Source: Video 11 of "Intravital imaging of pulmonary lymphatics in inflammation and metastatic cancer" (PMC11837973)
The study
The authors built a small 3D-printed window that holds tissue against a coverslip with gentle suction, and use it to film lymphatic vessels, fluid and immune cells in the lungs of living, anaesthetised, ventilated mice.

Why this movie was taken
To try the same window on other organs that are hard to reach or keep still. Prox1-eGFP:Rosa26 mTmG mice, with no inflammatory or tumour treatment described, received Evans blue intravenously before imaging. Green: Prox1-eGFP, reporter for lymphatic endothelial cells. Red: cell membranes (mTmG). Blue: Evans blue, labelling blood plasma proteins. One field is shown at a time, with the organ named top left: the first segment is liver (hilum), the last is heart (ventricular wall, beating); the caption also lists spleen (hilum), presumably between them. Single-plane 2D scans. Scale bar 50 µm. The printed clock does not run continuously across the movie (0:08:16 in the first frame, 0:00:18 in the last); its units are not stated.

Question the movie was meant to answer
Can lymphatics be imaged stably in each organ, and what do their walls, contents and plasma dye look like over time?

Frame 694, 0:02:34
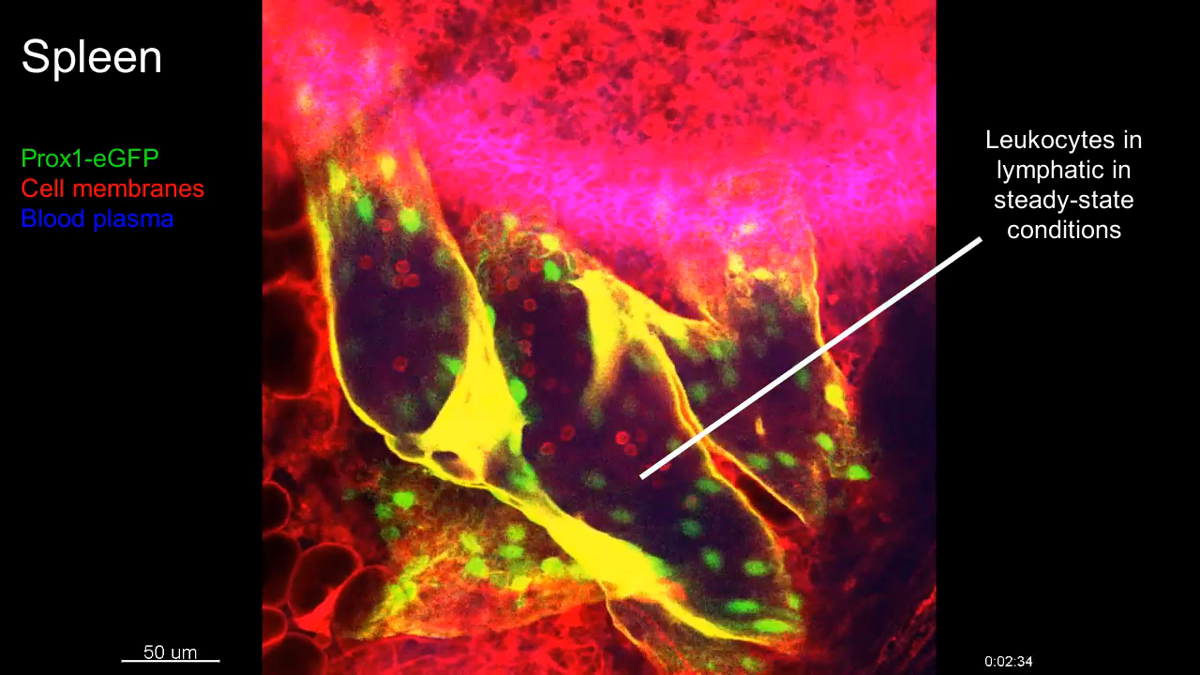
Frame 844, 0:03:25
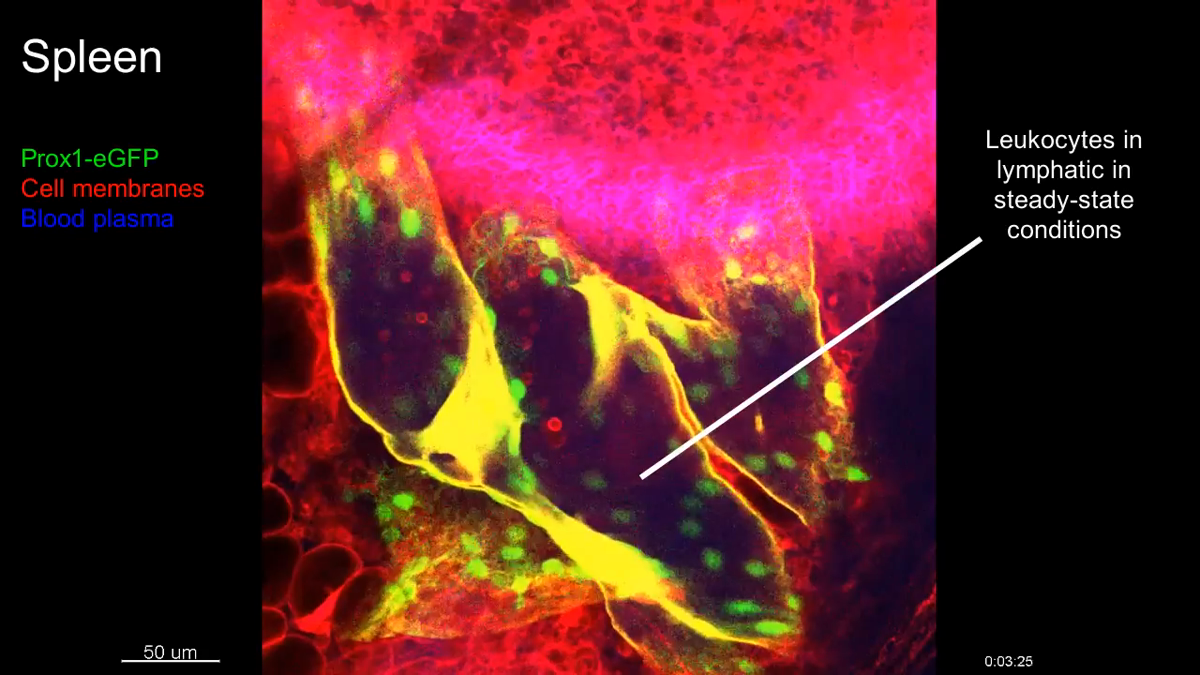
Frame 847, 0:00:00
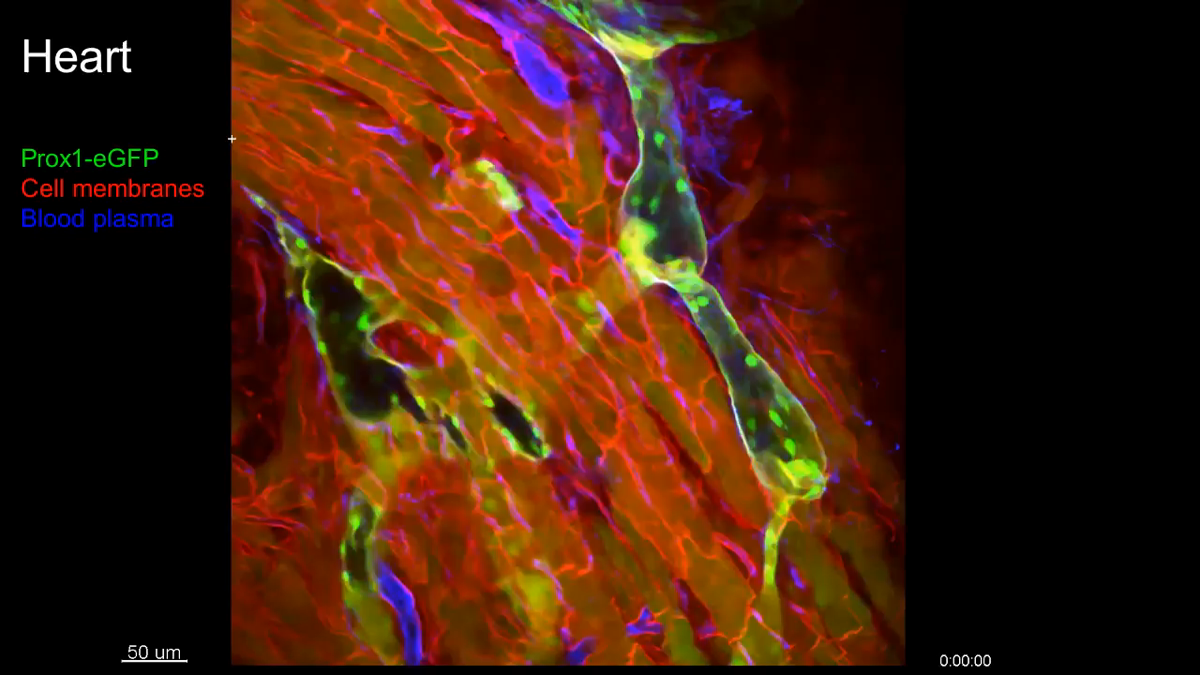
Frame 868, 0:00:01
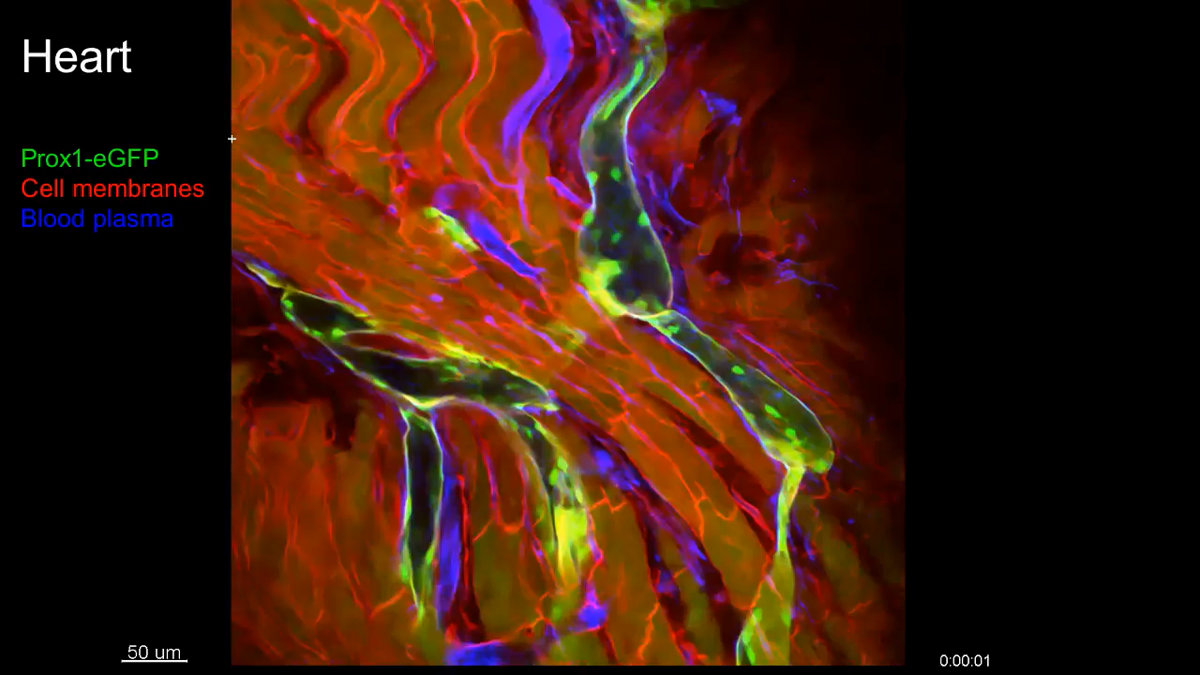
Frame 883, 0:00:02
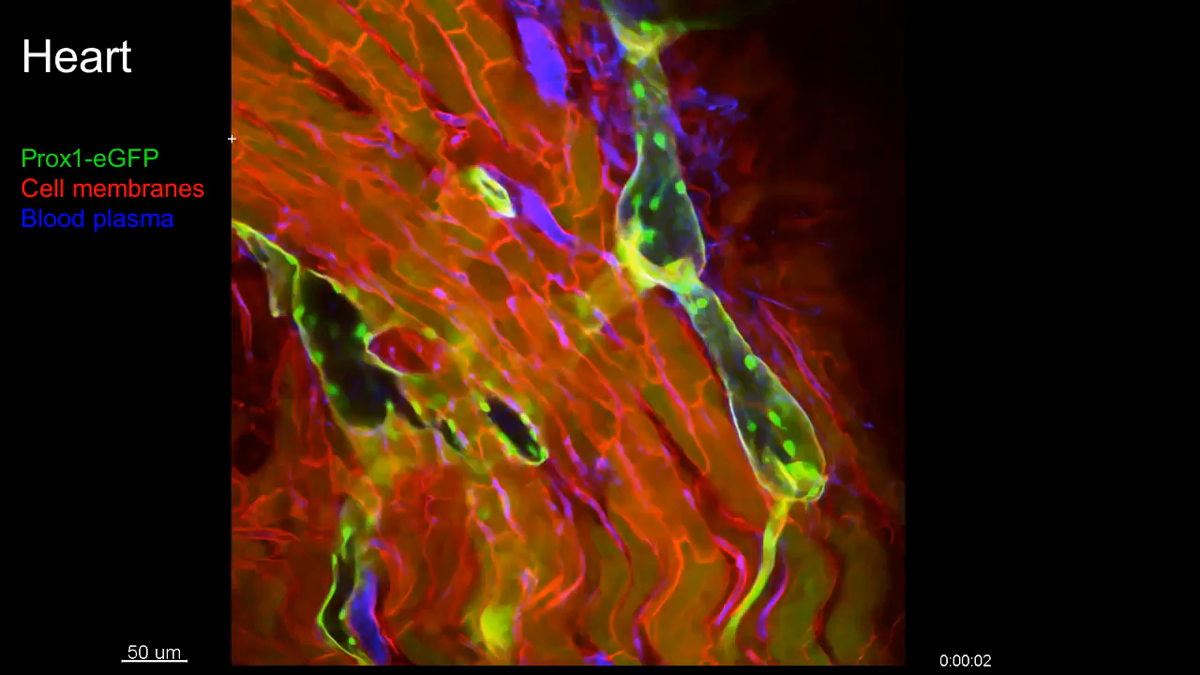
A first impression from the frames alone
A line of leukocytes is held almost stationary while others pass nearby. Seen: ring-like cells stand in a loose column at similar places across successive images, and the earlier notes report only a few µm of drift, with the lowest cells creeping against the main direction. Established: valve sinuses contain slow recirculating flow. Inference: they may sit in such a sinus or adhere weakly to lymphatic endothelium, making the fold a place where leukocytes linger without inflammation. A column with kept spacing also raises the question of a hidden structure aligning them.

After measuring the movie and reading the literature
Immune cells linger in a lymphatic pocket
In one lymph vessel at the mouse spleen, three white blood cells stayed in a row for at least 100 seconds beside a wall fold, drifting only 5-9 micrometres, while other cells passed the pocket mouth at least ten times faster; whether still fluid or weak sticking holds them is untested.

The cause is untested. There is no depth stack, bead or adhesion block, and the one flow test possible here failed: the speed of the three main cells did not significantly follow the stream (rank correlation 0.21-0.46 over 7 passing cells, p 0.29-0.64). What follows is one pocket in one vessel of one mouse.

What is seen is simple. White blood cells leaving the spleen are mostly swept along, but a short row stands beside a bright fold, in dye-filled lumen rather than in the wall. In 101 different images about one second apart, 3 of 3 upper cells are the same cells from start to end; a fourth is clear later. Over 93 s the three moved 5.5-9.0 um while the wall stayed within 0.08 um. All 7 cells tracked at the mouth were faster, at 2-23 um/s, than all four column cells, at 0.04-0.43 um/s; one cell just inside moved at 0.84. These mouth tracks were seeded by hand and several are very short. The neighbouring vessel has no lasting cell inside its lumen.

Parts of the first description fail. Spacing between the third and fourth cells opens from 7 to 17 um and the line bends by over 3 um, leaving little reason for a hidden rail. The lowest cells do not creep against the stream; they leave by the same exit, and others join from the right.

Shelter from flow is the likeliest cause, about 60%. For it: speed falls with depth, no cell is rigidly fixed, and the three share sideways direction in 7 of 9 steps, though vertical direction in only 5 of 9. Weak sticking or slow crawling on the sloping wall, about 25%, fits the same displacements. No return flow was resolved, so recirculation is not shown, and calling the fold a valve is inference.

Lung movies cannot decide: none showed a row by eye, but the numerical test missed a known adherent cell. The paper's Fig. S5B and text report abundant splenic lymphocytes, not this row. Eddies at lymphatic valves are known from isolated vessels and models. What remains new is one living, untreated splenic example with residence of at least 100 s: a modest new case of a known kind. Beads and cells filmed together in fast stacks would settle it.

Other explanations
1) Weak adhesion or slow crawling on the sloping left wall, about 25%. For: the column lies near the edge of an out-of-focus wall nucleus; 5-9 um in 93 s is a plausible crawling pace (established knowledge); failure of the flow-coupling test. Against: cells stay round and mostly share their sideways drift. Untested without z-data or blockade. 2) Slow side feeder rather than blind pocket, about 10%. For: net drift toward the exit, c3-c4 stretches. Against: no cell entered from above in 100 s. 3) Hidden strand or cell-cell cohesion, under 5%. For: nearly touching and straight at first. Against: line bends and opens, no strand in any channel. 4) Artefact (repeated frames, drift, cells in the wall): excluded for the lingering by 101 independent images, a wall steady to 0.08 um and lumen position. A shared focus change could still produce part of the common drift; c1 dims late.

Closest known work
Nearest: PMC8357335 (opened at passages): micro-PIV in isolated lymphatics shows eddies and recirculation at valve leaflets, first reported by Florey in 1927. Same: slow secondary flow beside folds. Differs: isolated vessels; no leukocyte residence in the passages read. PMC11141778 (opened at passages): simulated leukocyte transit, recirculation zones near valves, yet efficient transit. PMC6440485 (opened at passages): T cells and DCs arrest and cluster in inflamed skin capillaries; cells are passively carried in collectors. PMC11837973 (source, opened): adhesion in inflamed lung. Abstract only: PMC10452152, ICAM-1 absent from peripheral lymphatic vessels in naive mice; PMC11797557, neutrophils in venous valve pockets. Left as new: only a living, untreated splenic example with 3 cells and a residence of at least 100 s.

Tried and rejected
Flow coupling: not significant for c1-c3, withdrawn as support. Automatic triplet linking: 67 triplets against 35-68 in shuffled order, discarded; mouth speeds are from hand-seeded tracks, so biased to cells easy to follow. First column tracker merged c2 into c1, replaced. Persistence in lung movies failed its positive control. A blind-end cell offered earlier as 'held' scatters over about 3 um in 64 s, too near c2's 5.5 um to serve as a firm contrast; withdrawn. A closed eddy was not resolved.

